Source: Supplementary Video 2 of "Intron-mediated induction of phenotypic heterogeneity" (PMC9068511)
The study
The authors use budding yeast (Saccharomyces cerevisiae) to test how stress affects introns in ribosomal protein genes, the amount of the encoded protein in single cells, and how cells cope with starvation. Rps22B is a protein of the small ribosomal subunit whose gene has two introns.

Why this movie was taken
It follows individual cells through a series of media in a microfluidic chamber: rich medium (YPD), YPD with lithium chloride (an osmotic and cationic stress), starvation in spent medium, then YPD again. This is the shorter of two starvation lengths tested. Strain: Rps22B–GFP, from the yeast GFP library. Green is Rps22B–GFP; the paper describes a strong nucleolar signal. Grey is the transmitted-light image. Single panel, 100× objective, 30 °C, one image every 5 min. The top-left label names the medium (the meaning of the seconds in brackets is not stated); the top-right clock (h:min:s) runs from 0:00:05 to 21:30:06. Scale bar 10 µm.

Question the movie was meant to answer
How do the green signal and the growth, budding or survival of individual cells behave as the medium changes, and is there any relation between them?

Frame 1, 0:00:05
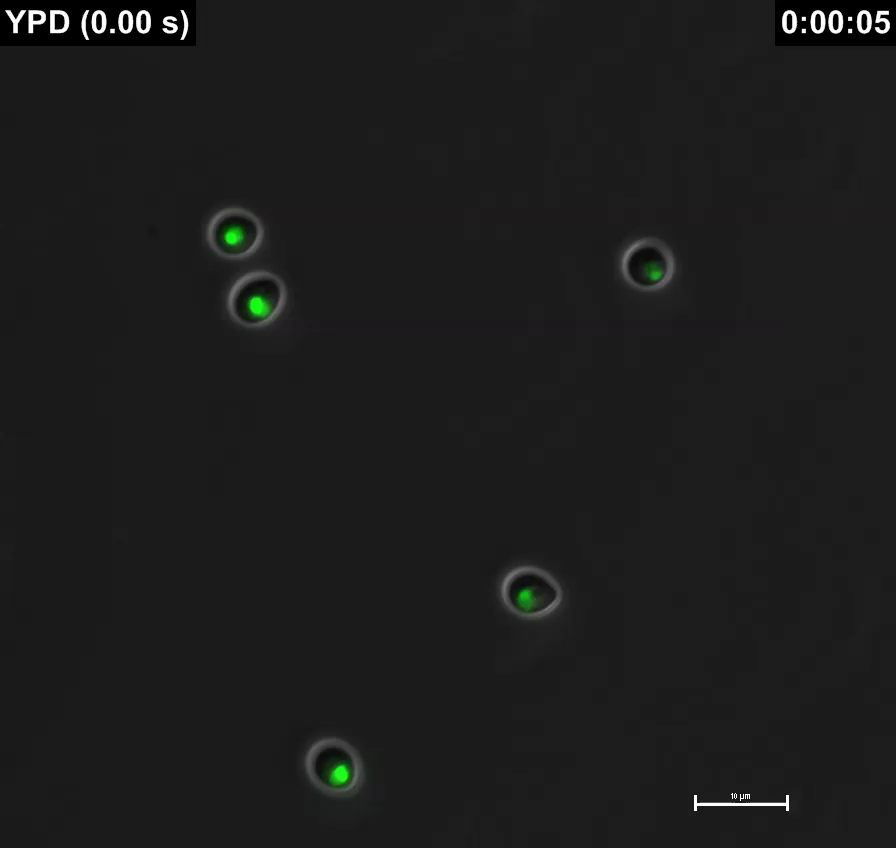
Each of these five budding yeast cells is a complete organism that grows by making ribosomes and divides by budding. The nucleolus transcribes ribosomal RNA and begins assembling it with imported proteins such as Rps22B; the young small subunits then leave for the cytoplasm. To make Rps22B, the cell must transcribe RPS22B and splice out two introns, so the amount of protein can depend on splicing as well as transcription. A near-identical protein, Rps22A, comes from a second gene, so a cell low in Rps22B need not lack ribosomes. The medium changes will test whether lithium and starvation alter Rps22B, and whether its level goes with a cell's growth or survival.

At the start, in YPD, the cells are single, about 5–6 µm across, and have no clear buds; one tapers at one end, which could be an emerging bud or just its shape. Rps22B–GFP is concentrated in one off-centre spot per cell, matching the nucleolus, with a fainter fringe that may be nucleoplasm. The cytoplasm is nearly dark at this display setting, so the signal mainly reports the nucleolar pool rather than finished ribosomes. Cells already differ: the isolated cell near the top is dimmest, while the neighbouring pair and the lowest cell are brighter, though focus could contribute. One frame cannot show whether they are growing.

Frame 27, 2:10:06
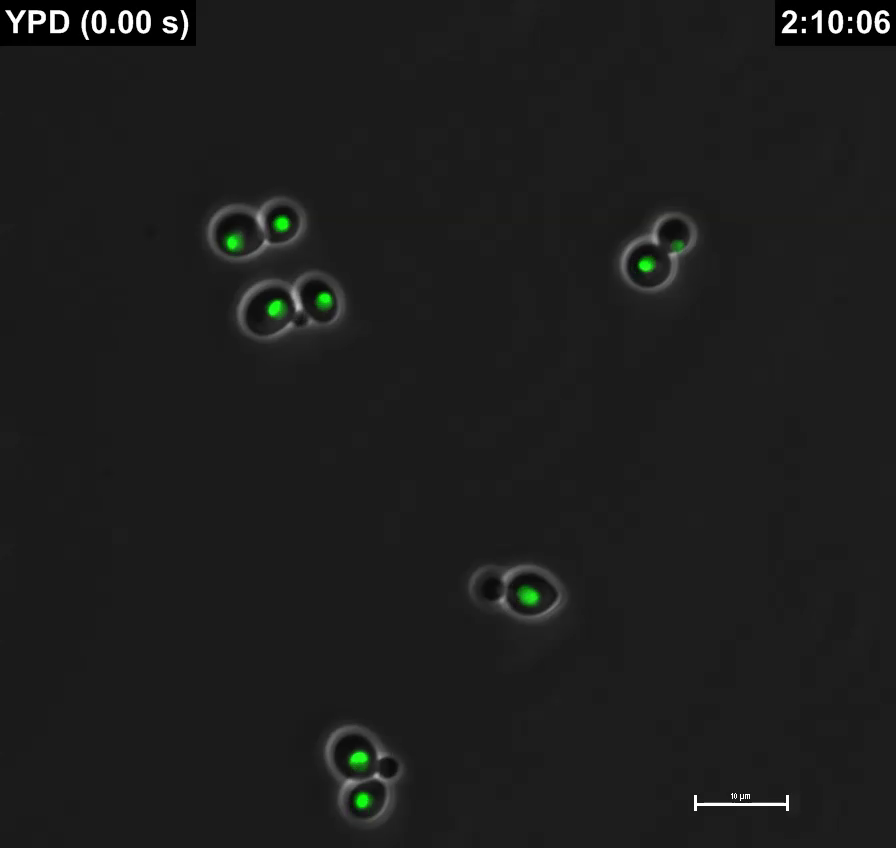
The cells have left their single, unbudded state and entered the division cycle in YPD, making new cytoplasm and sending it into buds. The pair and the lowest cell bud first, by about 0:45. The isolated cell follows at about 0:55–1:00 and the tapered cell at about 1:25–1:30. The tapered cell buds from the end opposite its point, so the taper was just its shape.

Buds start without Rps22B–GFP and gain a spot only when the nucleolus divides, about 40 min after budding in the fastest cells but about 60 min in the isolated one, whose bud receives a dim share at 1:55. This fits inheritance with the nucleus: in yeast, the ribosomal DNA is among the last DNA to separate in anaphase. The tapered cell has not yet passed on any. Two families already carry a second bud. Cells therefore differ in pace even in rich medium, a spread to remember before blaming any stress for a slow division.

The two initially dimmer cells budded last, then brightened. Perhaps both signal and timing reflect how quickly ribosome production resumed, but five cells cannot establish that.

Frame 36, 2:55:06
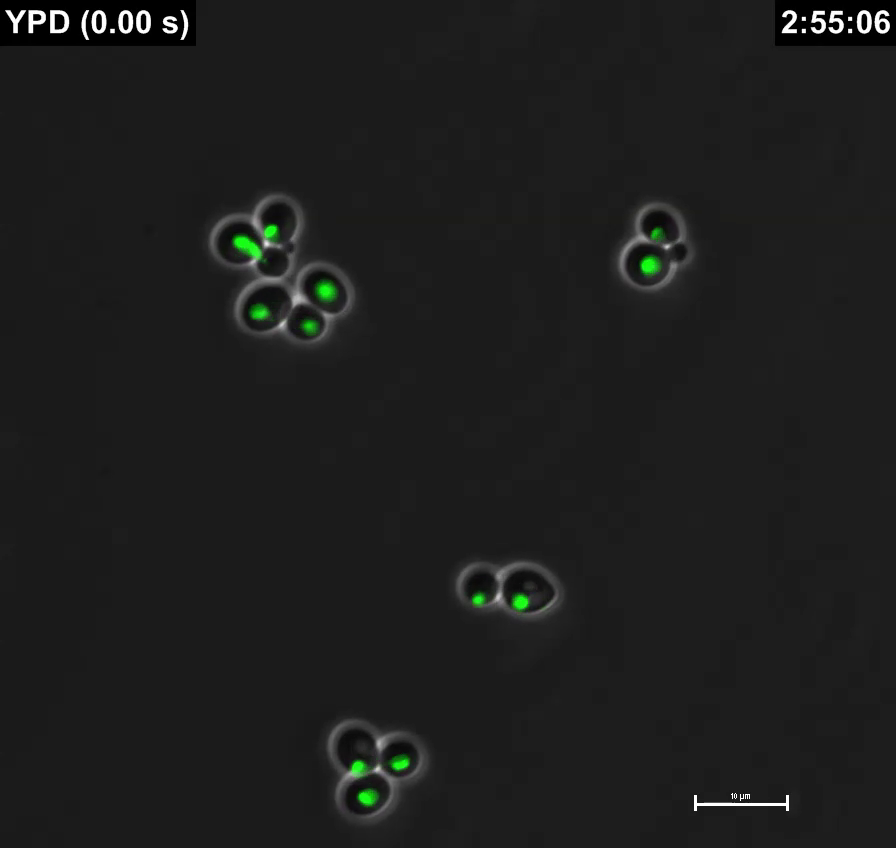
The families keep cycling without delay in YPD, and the nucleus-tied inheritance of Rps22B–GFP is now caught in the act. In the upper cell of the pair, the nucleolus has stretched into a rod aimed through the neck of its second bud, as expected when anaphase pulls the ribosomal DNA apart. The tapered cell passes the same stage quickly: its nucleolus is elongated at 2:25 and its bud has a dim spot at 2:30.

Second buds in the lower pair cell and the lowest family stay dark while they enlarge, then gain spots around 2:50, again about 40 min after budding. The mother's spot shrinks as the bud gains one, so this is mainly partitioning of existing nucleolar material. Newly received spots then brighten, probably through fresh synthesis and import, although refocusing may contribute.

Nucleolar spots rise from nine to twelve, and the isolated family starts another bud. Short-term dips in signal therefore reflect division, a baseline to remember when lithium arrives.

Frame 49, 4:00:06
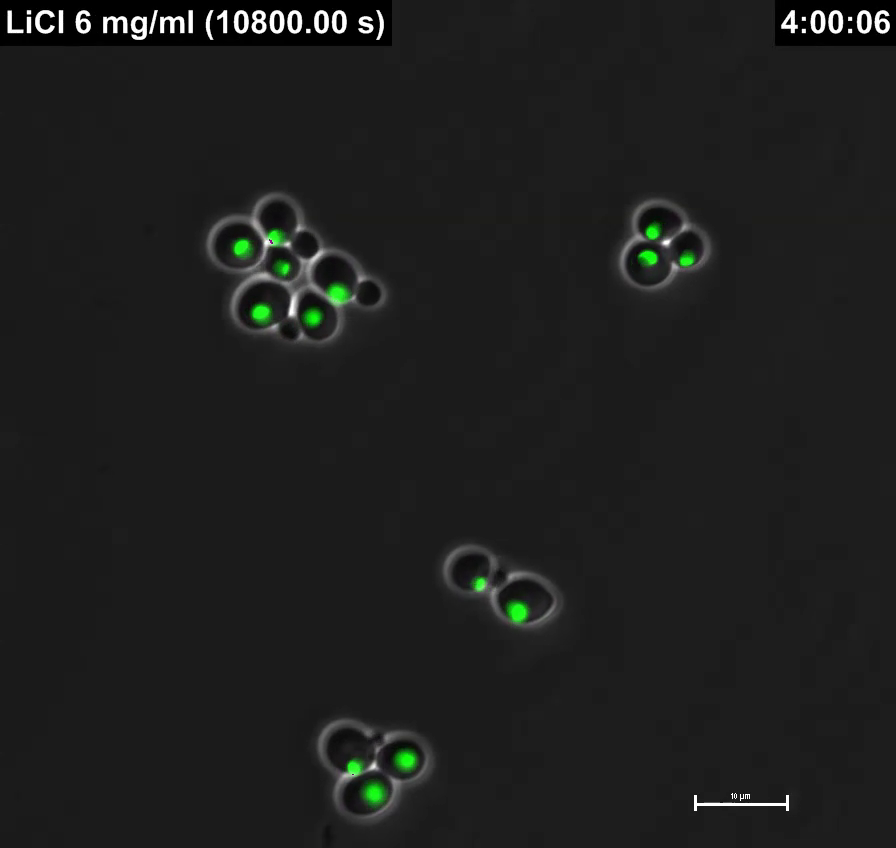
Lithium slows these cells without stopping growth or division. The switch comes at 3:00, matching 10,800 s, so the bracketed time probably marks when each medium starts. The outlined area of the families grows by about a fifth in this first lithium hour, against about a third in the last hour of YPD. The upper pair cell has completed the nucleolar split begun in YPD by the switch itself. The isolated family's mother stretches its nucleolus at 3:40 and its bud has a spot by 3:45, a little over an hour after budding; this mother took about as long in YPD, so her division shows no clear lithium delay. The small bud in the upper pair's family is older than an hour and still dark.

Four new buds appear: one at the pair's right-hand daughter by about 3:15, the others not until about 3:40–3:50. Fewer early buds, then more, fits known adaptation to osmotic stress, in which Hog1 signalling delays the cycle (reviewed in PMC9428294) while glycerol accumulates and pumps export lithium, though slower daughter cycles may contribute.

Nucleolar spots rise from twelve to fourteen and total Rps22B–GFP still increases. Any early change in RPS22B splicing or transcription could be hidden by existing protein and by near-saturated display.

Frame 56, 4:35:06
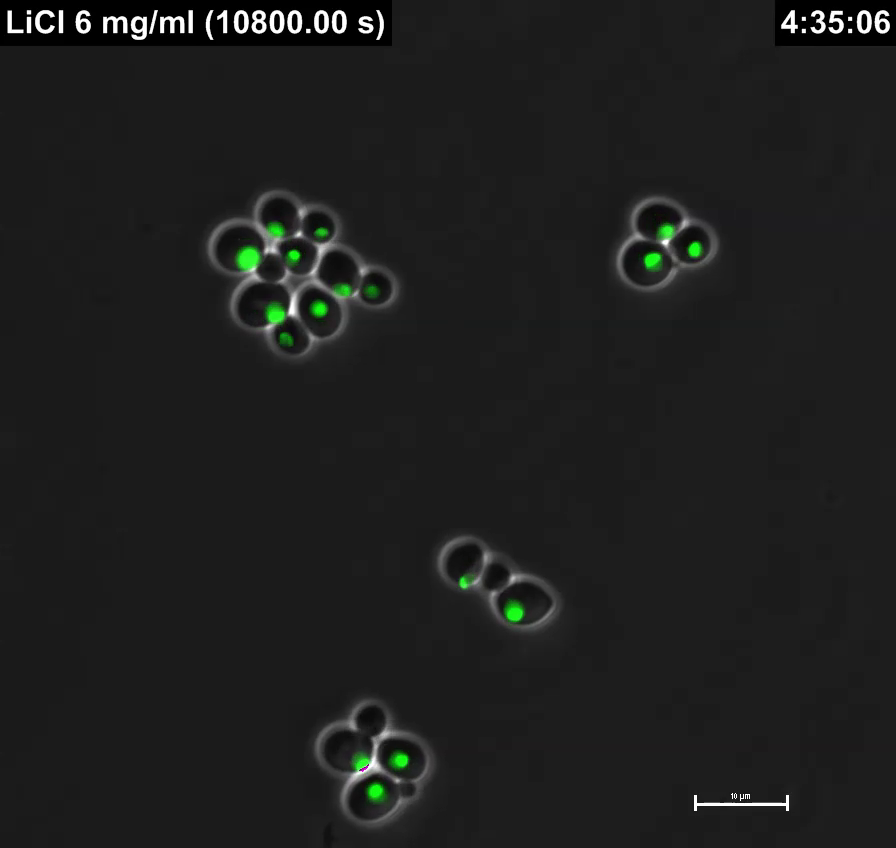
The cells are largely adapting to lithium and completing nuclear divisions again. Three of the buds that were dark at 4:00 receive a nucleolus, all in the pair's families. The topmost mother's nucleolus flattens, reaches toward its bud at 4:20 and has split by 4:25; the outer right-hand mother's draws into a tongue through the neck at 4:25 and has split by 4:30; the lowest bud gains a dim spot by 4:35. The first of these buds was already over an hour old at 4:00, so its division took about 90 minutes; the second took about 75 minutes, and the lowest, first visible near 3:40, about 50–55. The two slow ones belong to young daughters dividing for the first time, so lithium may have stalled cells caught early in the cycle, but slow daughter cycles could explain part of it.

New buds also start in the upper pair's family by 4:10 and the lowest family by about 4:25. The tapered and lowest families' older buds enlarge but stay dark.

Nucleolar spots rise from fourteen to seventeen. Three dividing mothers dim or shrink as expected from partitioning, while an undivided neighbour stays very bright, and the total Rps22B–GFP of all families together does not fall.

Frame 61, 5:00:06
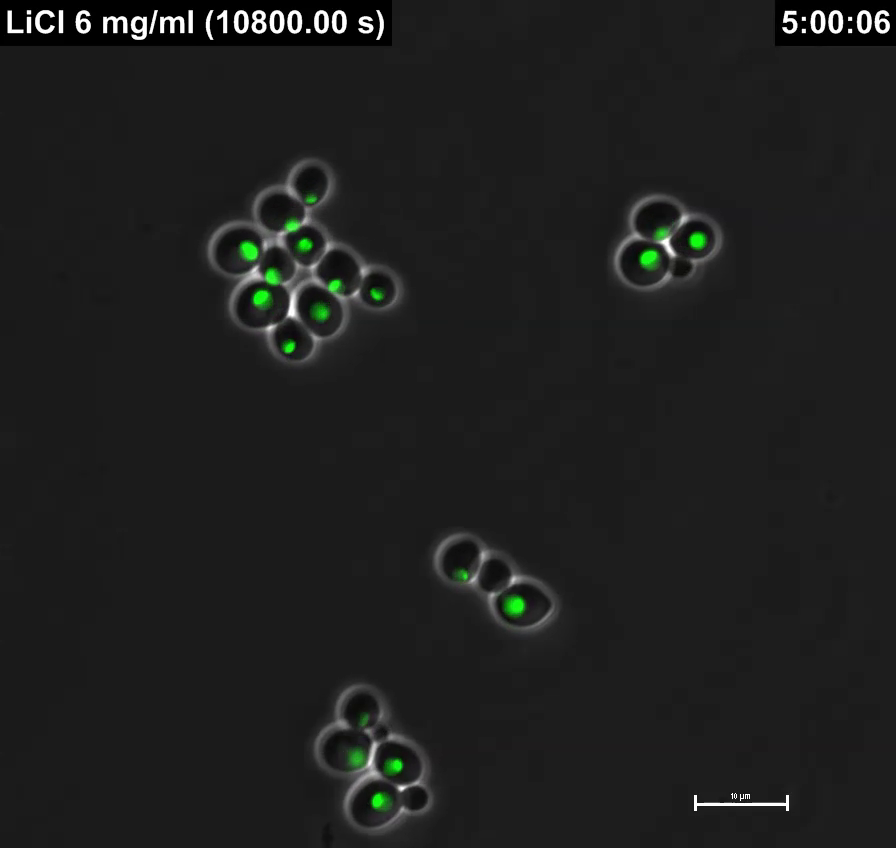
The cells keep dividing in lithium at very different paces, while the nucleolar supply of Rps22B–GFP stops keeping up with them. The large mother noted earlier as undivided and very bright now draws its nucleolus toward the dark bud at the centre of the cluster, splits it by about 4:50, and is left with a smaller spot. Its brightness therefore probably reflected a nucleolus grown before mitosis. This bud was visible by 4:10, so the division took about 40 minutes, as in the fastest YPD cells. In the lowest family, a mother's nucleolus stretches toward its bud at 4:50, and the bud holds a dim spot by 5:00, at least an hour after budding. The tapered family's similarly old bud is still dark.

The topmost daughter swings outward from 4:45 to 4:55, suggesting that cytokinesis has freed the neck, although crowding could push it. New buds start in the isolated and lowest families by about 4:45.

Nucleolar spots rise from seventeen to nineteen, yet total signal has stopped rising, so the average nucleolus holds less, and the lowest family's total falls by about a fifth. Dividing existing material cannot lower a family's total; slower supply is one possible cause, and small spots leaving focus another.

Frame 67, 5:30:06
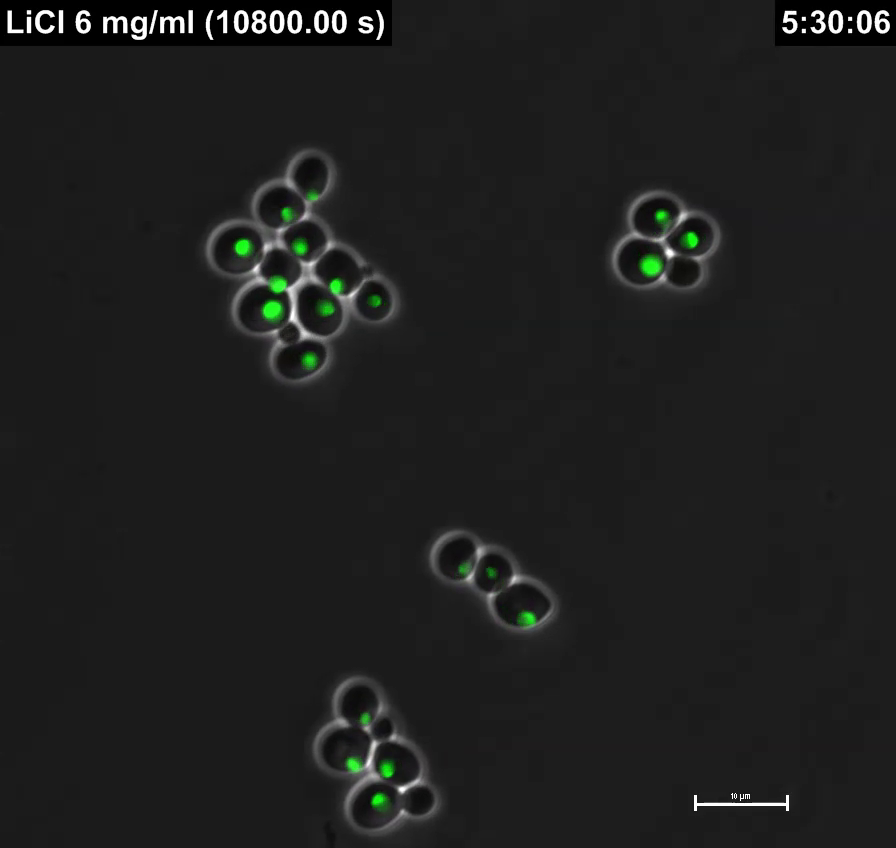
The slowest family finally completes the division that lithium seems to have delayed. The tapered mother's nucleolus shifts toward its bud from 5:10 and stretches at 5:15–5:20 while a faint share appears in the bud; by 5:25 a smaller spot lies at the mother's far side and the bud's spot is clear. This is what spindle elongation would produce, with one nuclear mass entering the bud and the other driven away from the neck. The bud began around 3:45–3:50, so division took roughly 85–90 minutes; the same mother needed about an hour in YPD, which makes this the clearest case of slowing.

Partitioning does not explain all of this family's dimming: mother, bud and first daughter together lose about two fifths of their Rps22B–GFP between 5:00 and 5:30. Reduced supply or retention is likely, although focus may contribute. The first daughter, which received its nucleolus about 2:30, still has no visible bud and a dim spot.

In the pair's families, the lowest daughter swings aside as a new bud appears beside it by 5:25, and another bud emerges on the right by 5:30. The isolated and lowest families' buds enlarge without nucleoli.

Nucleolar spots rise from nineteen to twenty. Signal holds in the pair's and isolated families, so the loss differs between lineages.

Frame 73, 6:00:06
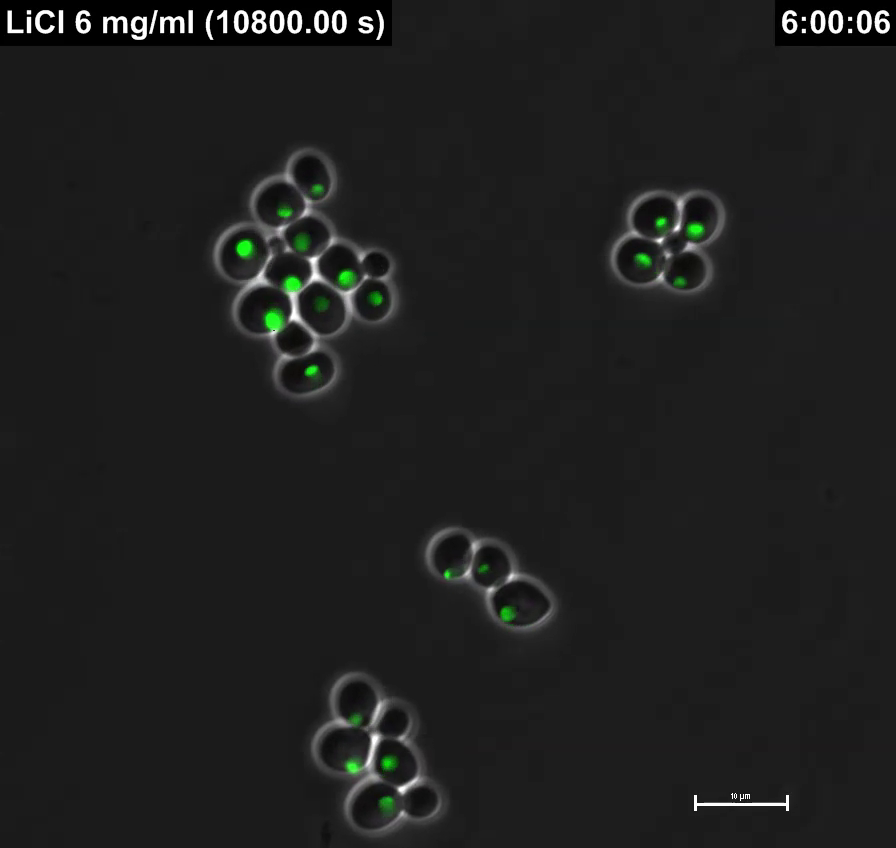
Lithium-treated cells keep dividing, but Rps22B–GFP now falls in three families while the pair's cluster holds its total. The isolated, tapered and lowest families together lose about a quarter of their nucleolar signal in half an hour, although no material leaves them. In the pair's cluster, too, a large inner cell's spot fades and becomes diffuse from about 5:40 and stays faint to 6:00 while neighbours remain bright. No bud receives its material, so partitioning is an unlikely cause. Reduced supply or retention of Rps22B is possible, but the blurred outline also fits a shift out of focus.

The tapered mother's first daughter, still unbudded, holds a smaller, more compact spot from about 5:40. Perhaps its nucleolus is contracting as ribosome production slows, though rotation could look similar.

In the isolated family, the mother's nucleolus stretches at 5:55, and by 6:00 it is smaller and the bud has a dim one, about 80 minutes after budding and longer than this mother's earlier two divisions. Nucleolar spots rise to twenty-one. New buds appear there and in the pair's cluster. The lowest family's right-hand bud remains dark, although its mother's nucleolus moves toward it. Growth therefore continues while the nucleolar pool thins in some lineages.

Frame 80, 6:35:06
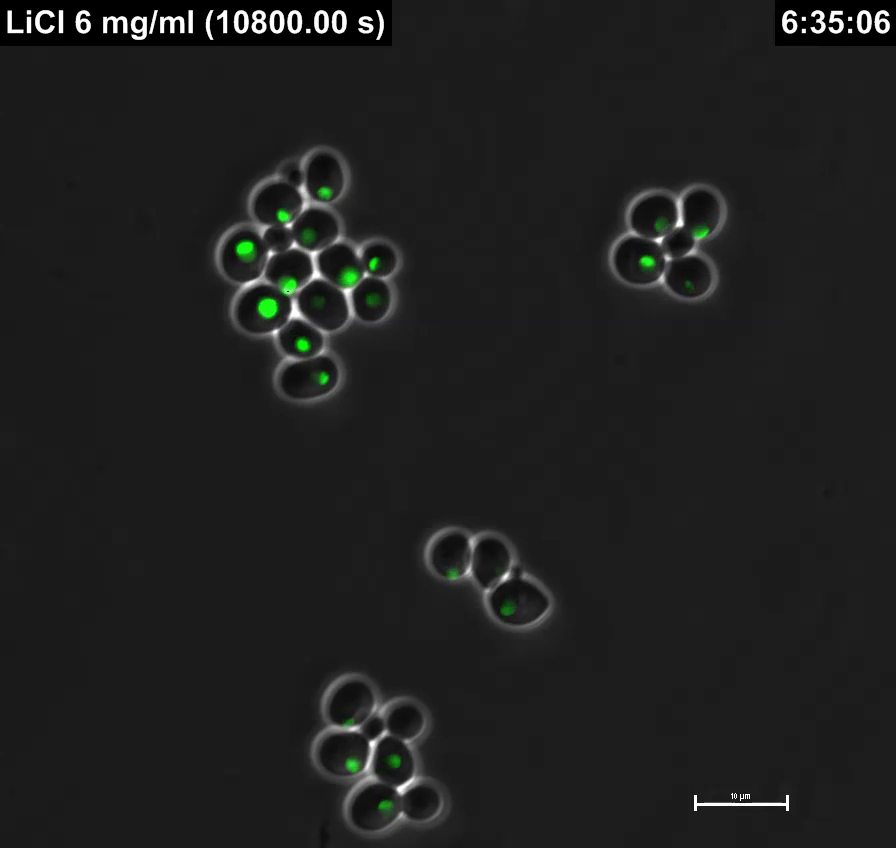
Rps22B–GFP is now diverging between cells in lithium: fast-dividing cells in the pair's cluster rebuild bright nucleoli and that cluster's total rises, while the other three families together lose a further quarter or more. In the pair's cluster, the lower bud gains a spot by 6:10, about 45 minutes after budding. The right-hand mother's nucleolus stretches through the neck at 6:20 and splits by 6:30, about 55 minutes after budding. Both daughters brighten quickly, and the first bud's mother regains a large, bright spot, suggesting active synthesis and import.

The faint inner cell stays dim for 35 minutes, making a brief focus shift less likely. In the tapered family, the middle cell's spot almost vanishes without division and the mother dims. The first daughter's spot broadens again, so its earlier compaction was probably rotation or focus. Reduced supply or retention of Rps22B could explain the fading, but local focus remains possible.

Dim cells can still grow: a bud appears at the tapered mother by about 6:25. Others start in the topmost and lowest families, whose two large right-hand buds stay dark, either awaiting nuclei or holding too little Rps22B to see.

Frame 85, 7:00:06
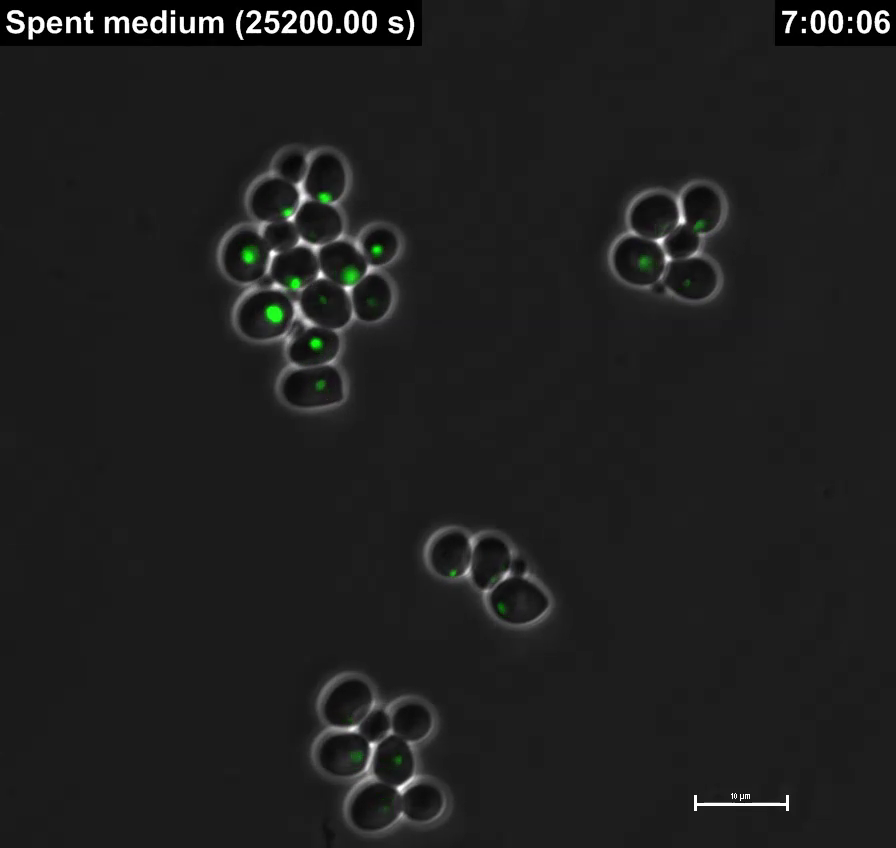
The cells meet spent medium just as Rps22B–GFP dims in every family. The pair's cluster keeps its brightness through 6:55, while the other families, already fading in lithium, keep little; at 7:00 total nucleolar signal is about 45% lower than five minutes before, and the lowest family's bottom mother is almost dark. If the bracketed 25,200 s is the switch time, starvation is only seconds old, too soon for lost splicing or synthesis to deplete the protein. Starvation is known to inhibit TORC1 and shrink nucleoli (PMC6721496). Glucose loss also acidifies the cytosol (PMC6516148), which could dim GFP faster; an earlier arrival of the medium, or a focus or exposure shift, is possible too. Later frames must show whether the dimming persists.

Before that, cells were still growing in lithium: the topmost bud enlarges, the isolated family starts a bud by 6:50, and tiny buds appear in the pair's cluster, including one between the brightest lower-left mother and its daughter. No bud visibly gains a nucleolus, and the lowest family's two large right-hand buds remain dark. The tapered family's middle cell again shows a faint spot at its edge, so its near-disappearance was probably partly position or focus. The pair's faint inner cell keeps only a small, compact spot, which supports a lasting low Rps22B–GFP state.

